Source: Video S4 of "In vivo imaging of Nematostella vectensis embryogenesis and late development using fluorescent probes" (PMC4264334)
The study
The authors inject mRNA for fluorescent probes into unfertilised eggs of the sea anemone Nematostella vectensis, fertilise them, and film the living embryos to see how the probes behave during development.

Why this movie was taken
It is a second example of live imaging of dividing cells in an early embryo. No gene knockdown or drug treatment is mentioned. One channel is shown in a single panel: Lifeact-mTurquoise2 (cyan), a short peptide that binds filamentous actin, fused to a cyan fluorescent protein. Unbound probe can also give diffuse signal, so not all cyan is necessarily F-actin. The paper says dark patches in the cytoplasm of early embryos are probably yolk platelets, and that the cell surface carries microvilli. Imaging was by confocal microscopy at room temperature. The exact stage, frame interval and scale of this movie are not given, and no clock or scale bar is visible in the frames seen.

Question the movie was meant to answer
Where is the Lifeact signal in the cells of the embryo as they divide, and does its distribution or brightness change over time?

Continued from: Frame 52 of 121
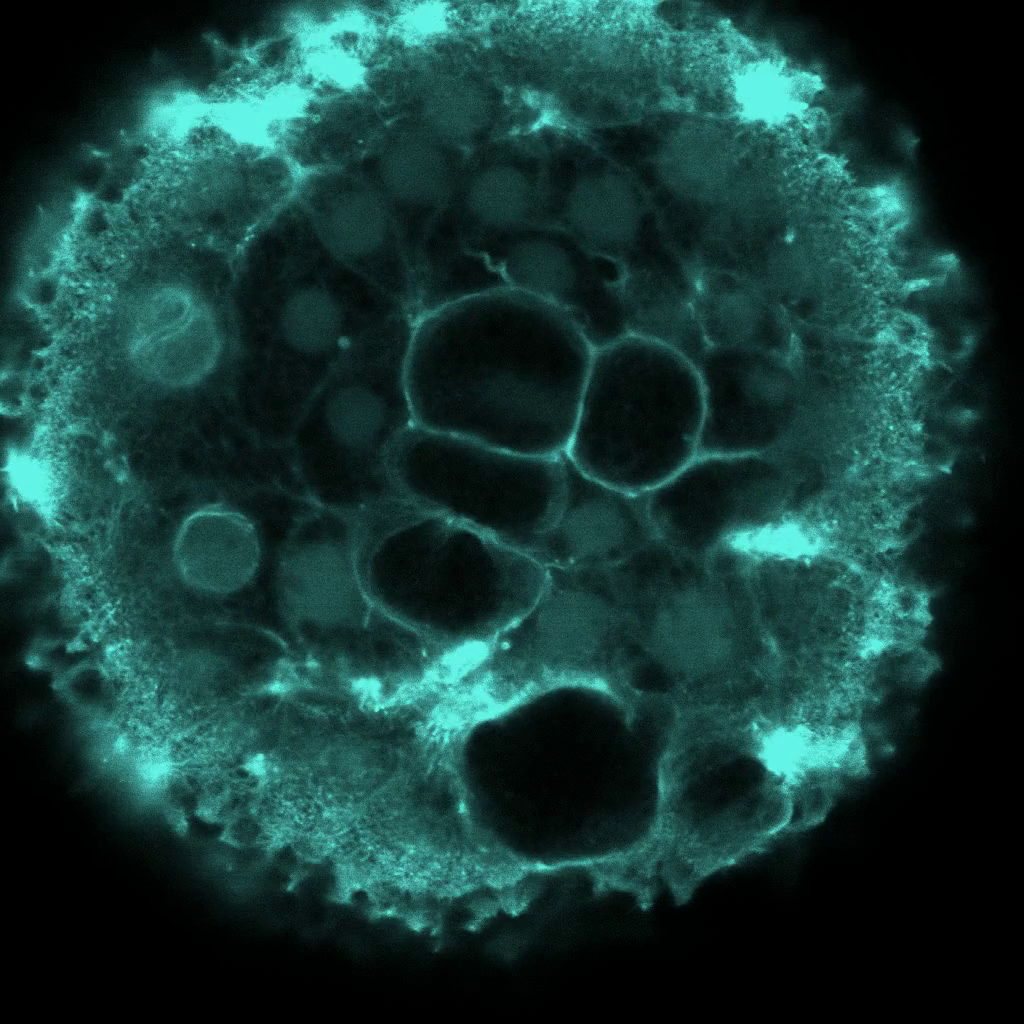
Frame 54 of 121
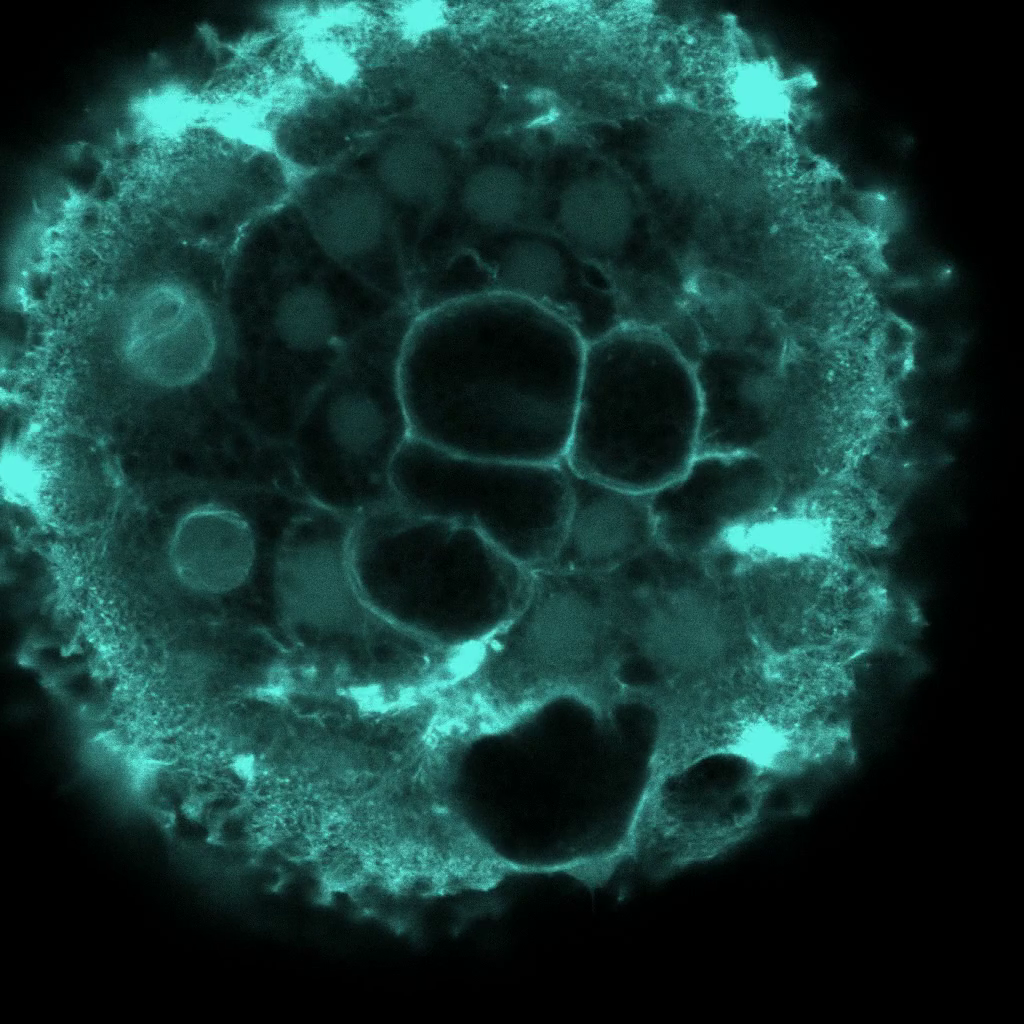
The large flank cell is probably still furrowing. Beside a notch on its interior side, where the furrow first formed, a small rounded lobe now stands out from what looked like one bigger daughter. That dark body may therefore hold parts of both future daughters, with the furrow tilted to this section; a relaxing cortex pushed in by its neighbours is the other explanation. Its cortical actin has dimmed on part of the inner side but stays crisp along the edge facing the surface, so softening cannot be separated from the changing plane. The small profile under the surface clump is shrinking, as expected if the section is leaving that part of the cell.

The central daughters are fitting around each other: their border has gained a small peak, and the upper one bends around the lower. Neither shows a re-formed nucleus.

The two mitotic cells above remain undivided. The larger is squarer, still with a faint probable spindle region, and the smaller is slightly longer, perhaps approaching anaphase or being pressed by neighbours. The folded nucleus near the opposite flank keeps its outline and its fold, so envelope breakdown is not evident.

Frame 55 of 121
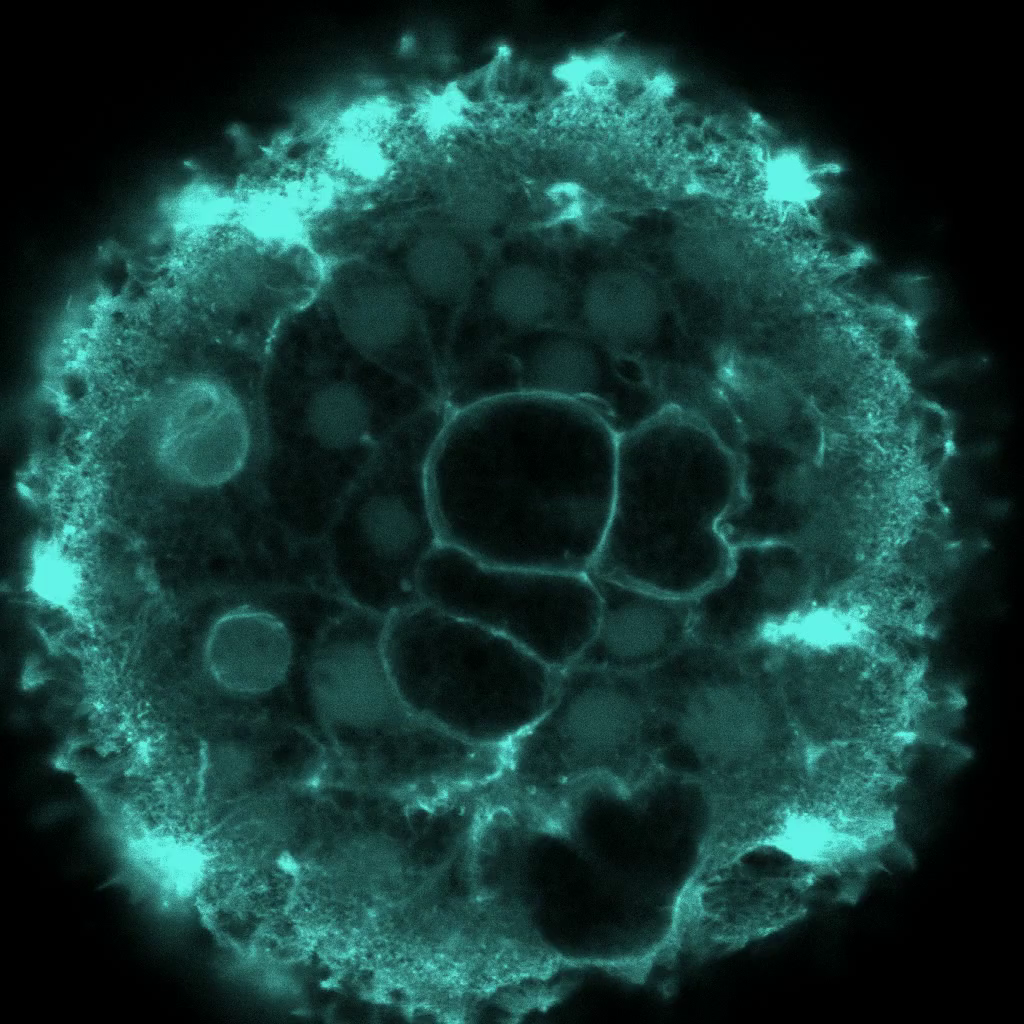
The smaller of the two mitotic cells has begun cytokinesis, confirming that its lengthening was preparation for division. A sharp notch has cut in from its outward-facing side, while its border with the larger mitotic cell remains smooth. This is probably another one-sided furrow. The flank cell is furrowing from the interior, so ingression can start from either side in this embryo, perhaps where the spindle lies closer or neighbours resist least. Here the notch tip carries a small bright actin fold, the nearest thing yet to local furrow enrichment, although overlapping membranes could produce it.

The larger neighbour has rounded again without furrowing. The flank cell's interior notch has deepened into a heart shape whose two lobes are probably the forming daughters, although the embryo jumped in the field at this moment and the plane may have changed. The central daughters' shared border has smoothed, and the clump beneath them has thinned, though the shift may contribute. Both rimmed nuclei, folded and smooth, remain intact.

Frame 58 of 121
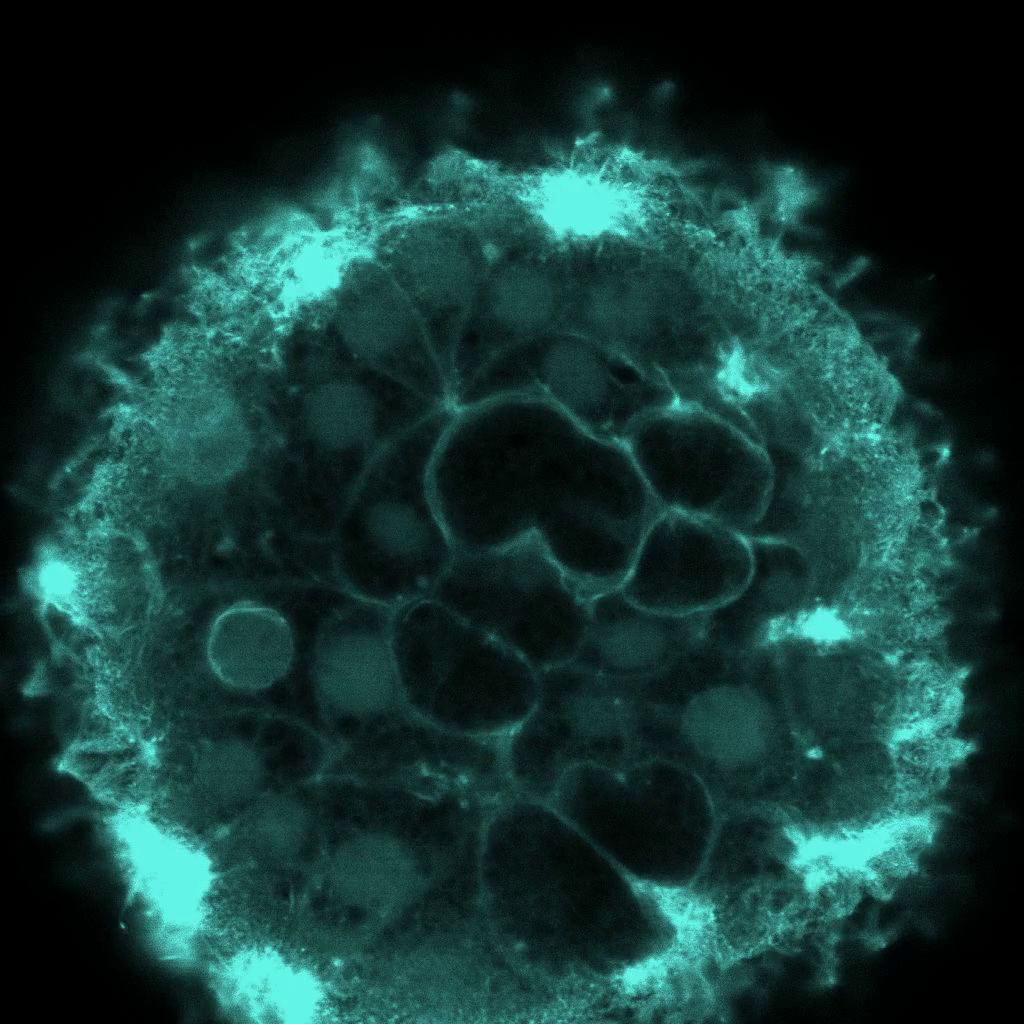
The smaller mitotic cell has finished dividing: its outer notch ran inward to the opposite side, leaving a complete actin border and two rounded daughters, which supports the one-sided reading. Its larger neighbour followed almost immediately, stretching past round and then furrowing. A deep notch now cuts in from the side of the central daughters, with only a shallow dip opposite, so constriction is two-sided but very unequal. The upper central daughter, its cortex already faded, rises as a peak into that notch; a softened cell probably yields and fills the space. Its sister keeps a clearer outline.

The flank cell's division now looks complete. A line ran from its interior notch across the heart, first faint and then sharp, and a bright tuft caps its outer end, leaving two daughters. Its furrow began near frame 49 and closed by about frame 57, against two or three frames in the smaller cells, as a wider cell would need, although a tilted border swept by the drifting section could exaggerate the delay.

The folded nucleus has dimmed to a streaked patch without a crisp rim. The section has clearly changed there and probably only grazes it, so this is not evidence of envelope breakdown. The long-rimmed nucleus is intact.

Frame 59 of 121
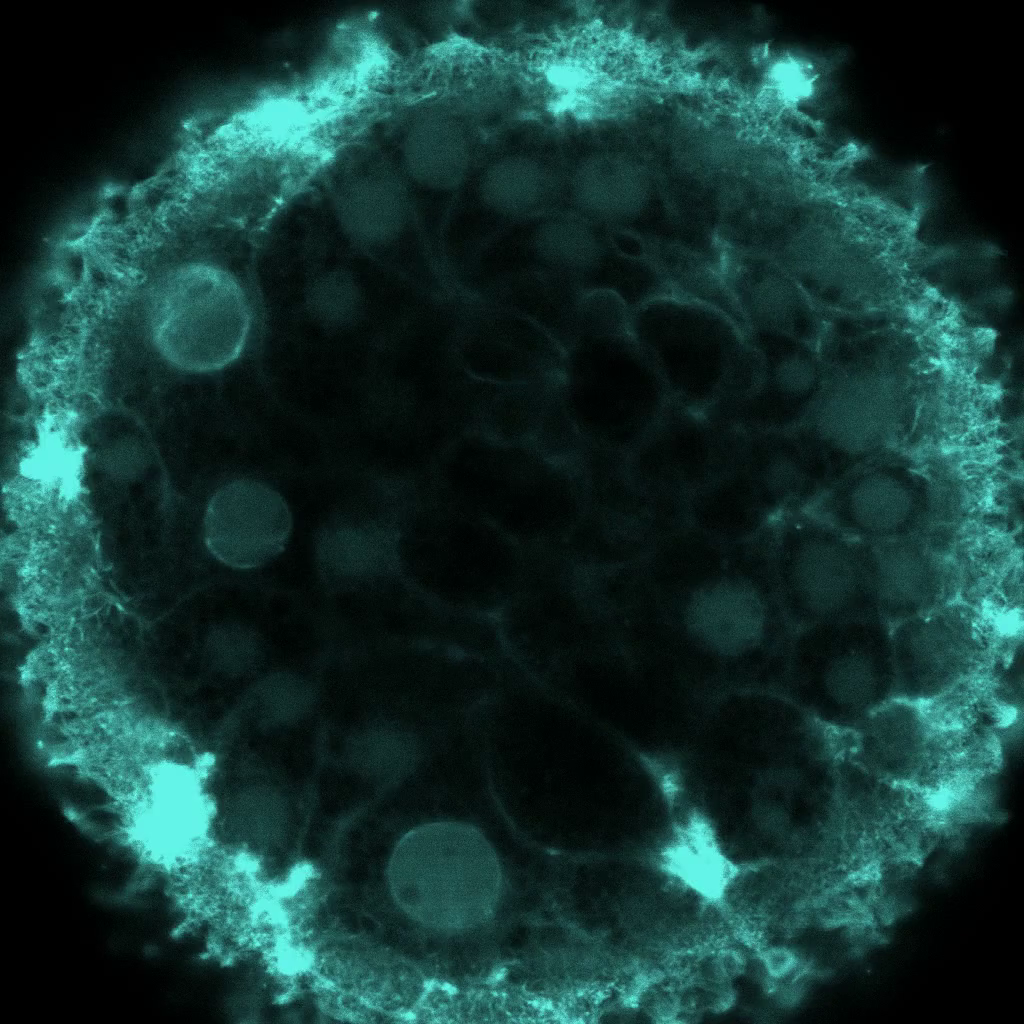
The embryo is now cut at a different, probably deeper level: its outline is wider, new nuclei have appeared together, and interior borders have all dimmed at once. Yolk scatter probably accounts for much of that dimming, so it should not be read as synchronized actin loss. Faint outlines where the larger mitotic cell was furrowing show profiles meeting at a small bright point, which fits a nearly closed furrow but is too dim here to prove it.

The folded nucleus is round, with a crisp Lifeact rim and curved bright streaks across its face, so its envelope has not broken down. A wrinkled but intact envelope carrying actin explains both its folds in this view and the streaks left when the section grazes it.

The long-rimmed nucleus remains smooth, its rim weaker and patchy in this section. A larger, thin-rimmed nucleus is visible near the surface, and several small cells along the opposite flank hold plain round nuclei, fitting interphase. In one flank daughter, beside the bright actin left at its new border, a mottled patch is probably a nucleus re-forming. Cell-cycle timing thus still differs across the embryo.

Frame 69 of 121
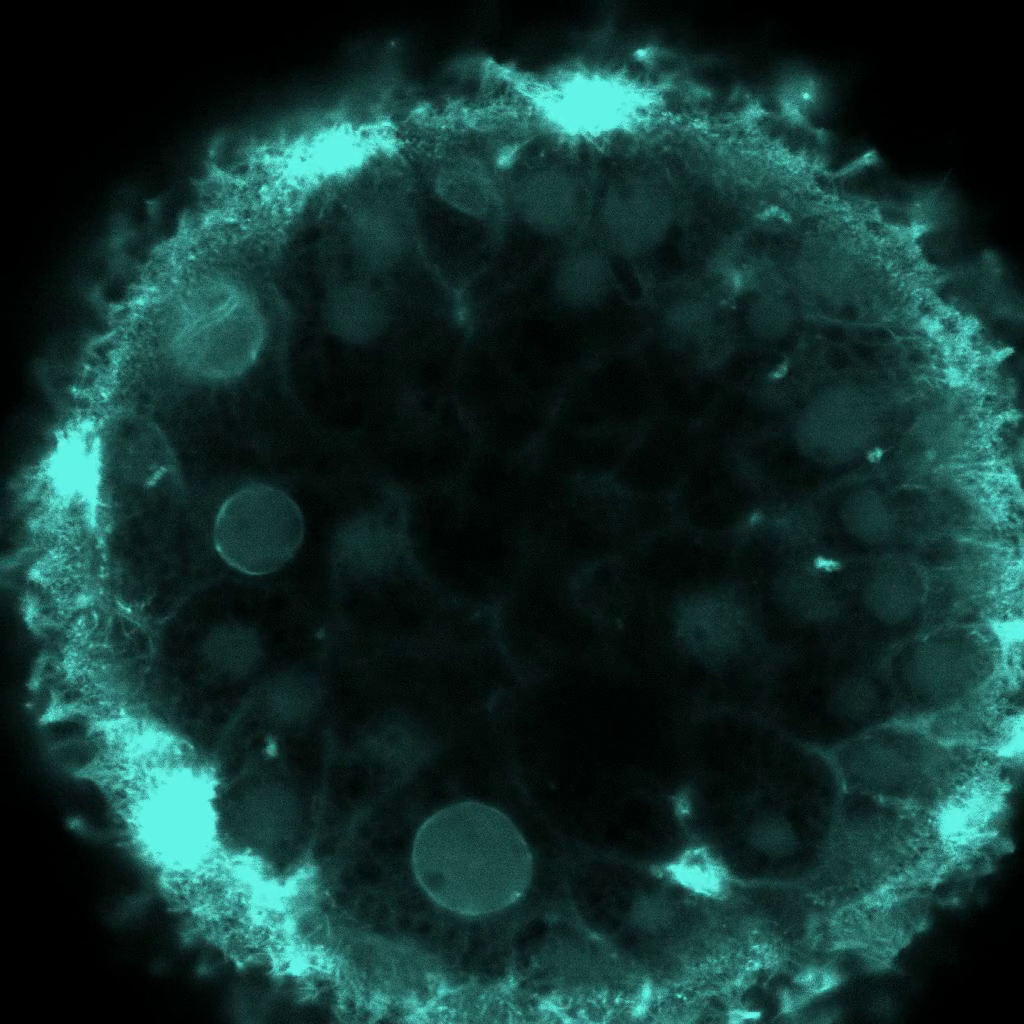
Another cell has entered mitosis, near the surface. Its plain round nucleus gained a crisp Lifeact rim, shrank to a tight ring, then crumpled into an angular, fainter zone, fitting envelope breakdown. This again supports an actin shell collapsing with the envelope; cortical rounding is not yet clear.

The larger mitotic cell has probably completed division. In faint outline, two cells sharing one border came to occupy its place by about frame 64, beside the smaller cell's daughters. All these outlines then faded further, consistent with post-mitotic cortical relaxation, though depth limits that reading. In the flank daughter beside the shrinking interior clump, the mottled patch has become a compact nucleus, probably one re-forming after division.

The larger folded nucleus has not broken down. Its streaks gathered into long, nearly parallel ridges, yet it stayed round and its rim faded partly. Such folds can therefore persist without imminent breakdown, while shrinkage and crumpling remain the better predictor. Both smooth rimmed nuclei are intact.

Short Lifeact-rich rods and loops now come and go at scattered places, including a hook beside the folded nucleus that soon vanished. They may be transient membrane folds or actin on internalised vesicles, but their identity is uncertain.

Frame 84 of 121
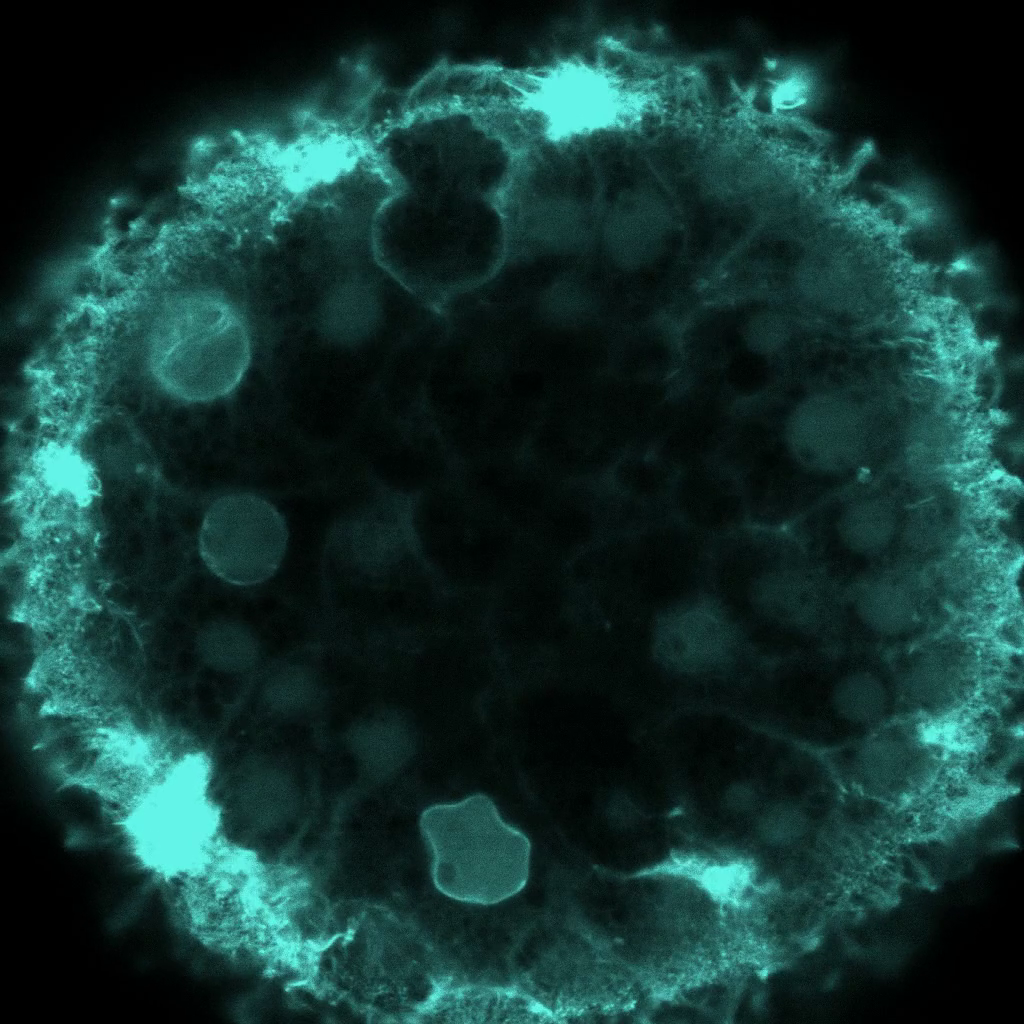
The cell near the surface whose nucleus crumpled earlier has rounded inside a continuous F-actin cortex and is now in cytokinesis, completing the link from nuclear collapse to division. It stayed round for much of the interval, then quickly pinched from both sides into outer and inner lobes still joined at the waist. Division along this axis would place one daughter deeper. Lifeact again shows no distinctly brighter ring, and the surface coat arches over the outer lobe.

The large thin-rimmed nucleus near the opposite surface stayed smooth, then dented and became scalloped, with a sharper rim. It still holds diffuse probe and a dark spot, possibly a nucleolus, so its envelope has probably not opened; actin may be pulling it inward. Nearby, a smaller nucleus gained a rim, shrank to a bright knot and vanished, fitting breakdown, although it may have left the plane.

The folded nucleus remains round with persistent ridges, and the long-rimmed nucleus stays smooth.

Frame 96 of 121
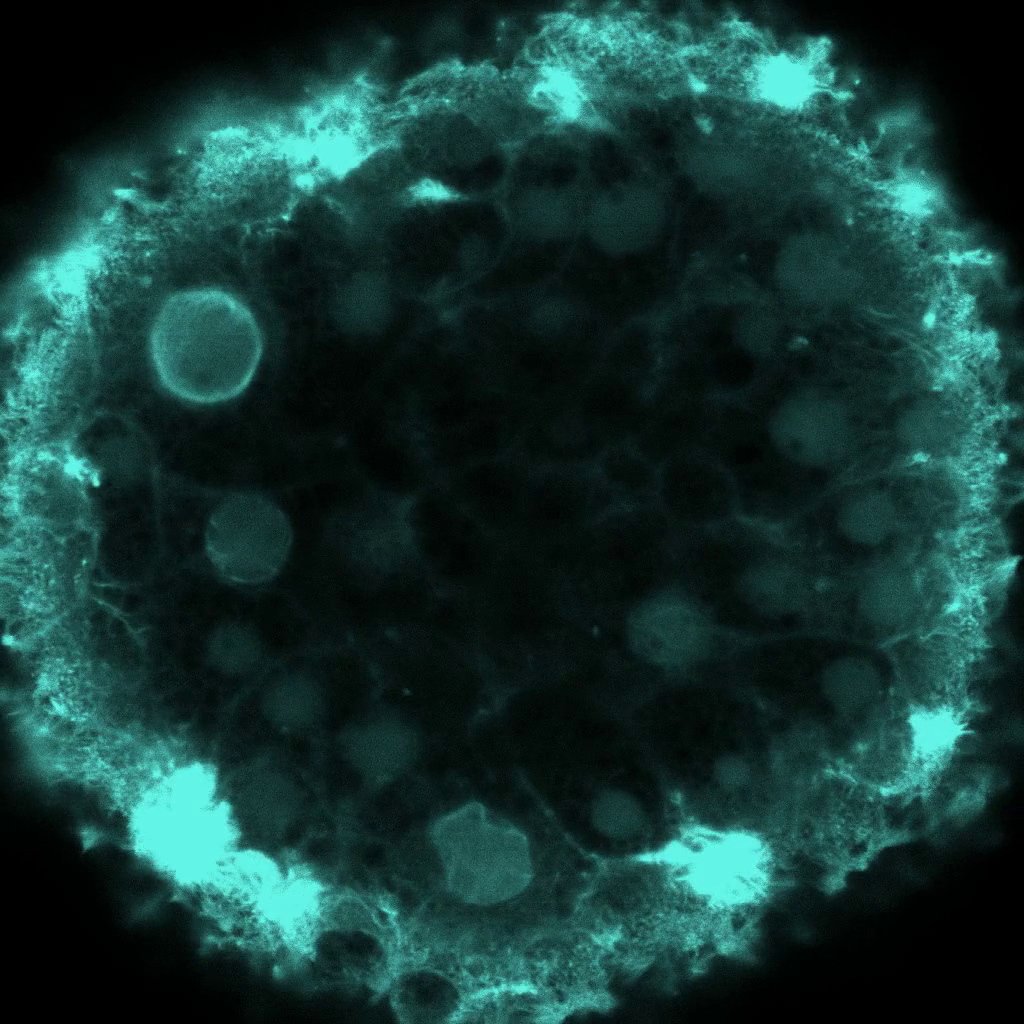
The surface cell has finished cytokinesis, and its daughters are relaxing. The waist closed quickly into outer and inner cells. A short F-actin strip then brightened at their interface and persisted as both cortices faded, so interior strips can mark a recent division, perhaps as furrow actin or trapped microvilli.

At the opposite surface, a dark cell rounded within an actin rim and has probably split into two small, rimmed profiles. It lies where the small nucleus collapsed to a knot, supporting envelope breakdown there.

The scalloped nucleus held its shape, then lost most of its rim and became more ragged. It still retains diffuse probe, so breakdown may be near but is not evident. The folded nucleus instead lost its ridges and gained a strong, even rim. Actin may have redistributed over its envelope, or the section may now cross its equator.

Two surface clumps grew steadily while the one beside the divided cell shrank, so microvillar bunching is locally controlled, although a focal shift may contribute.

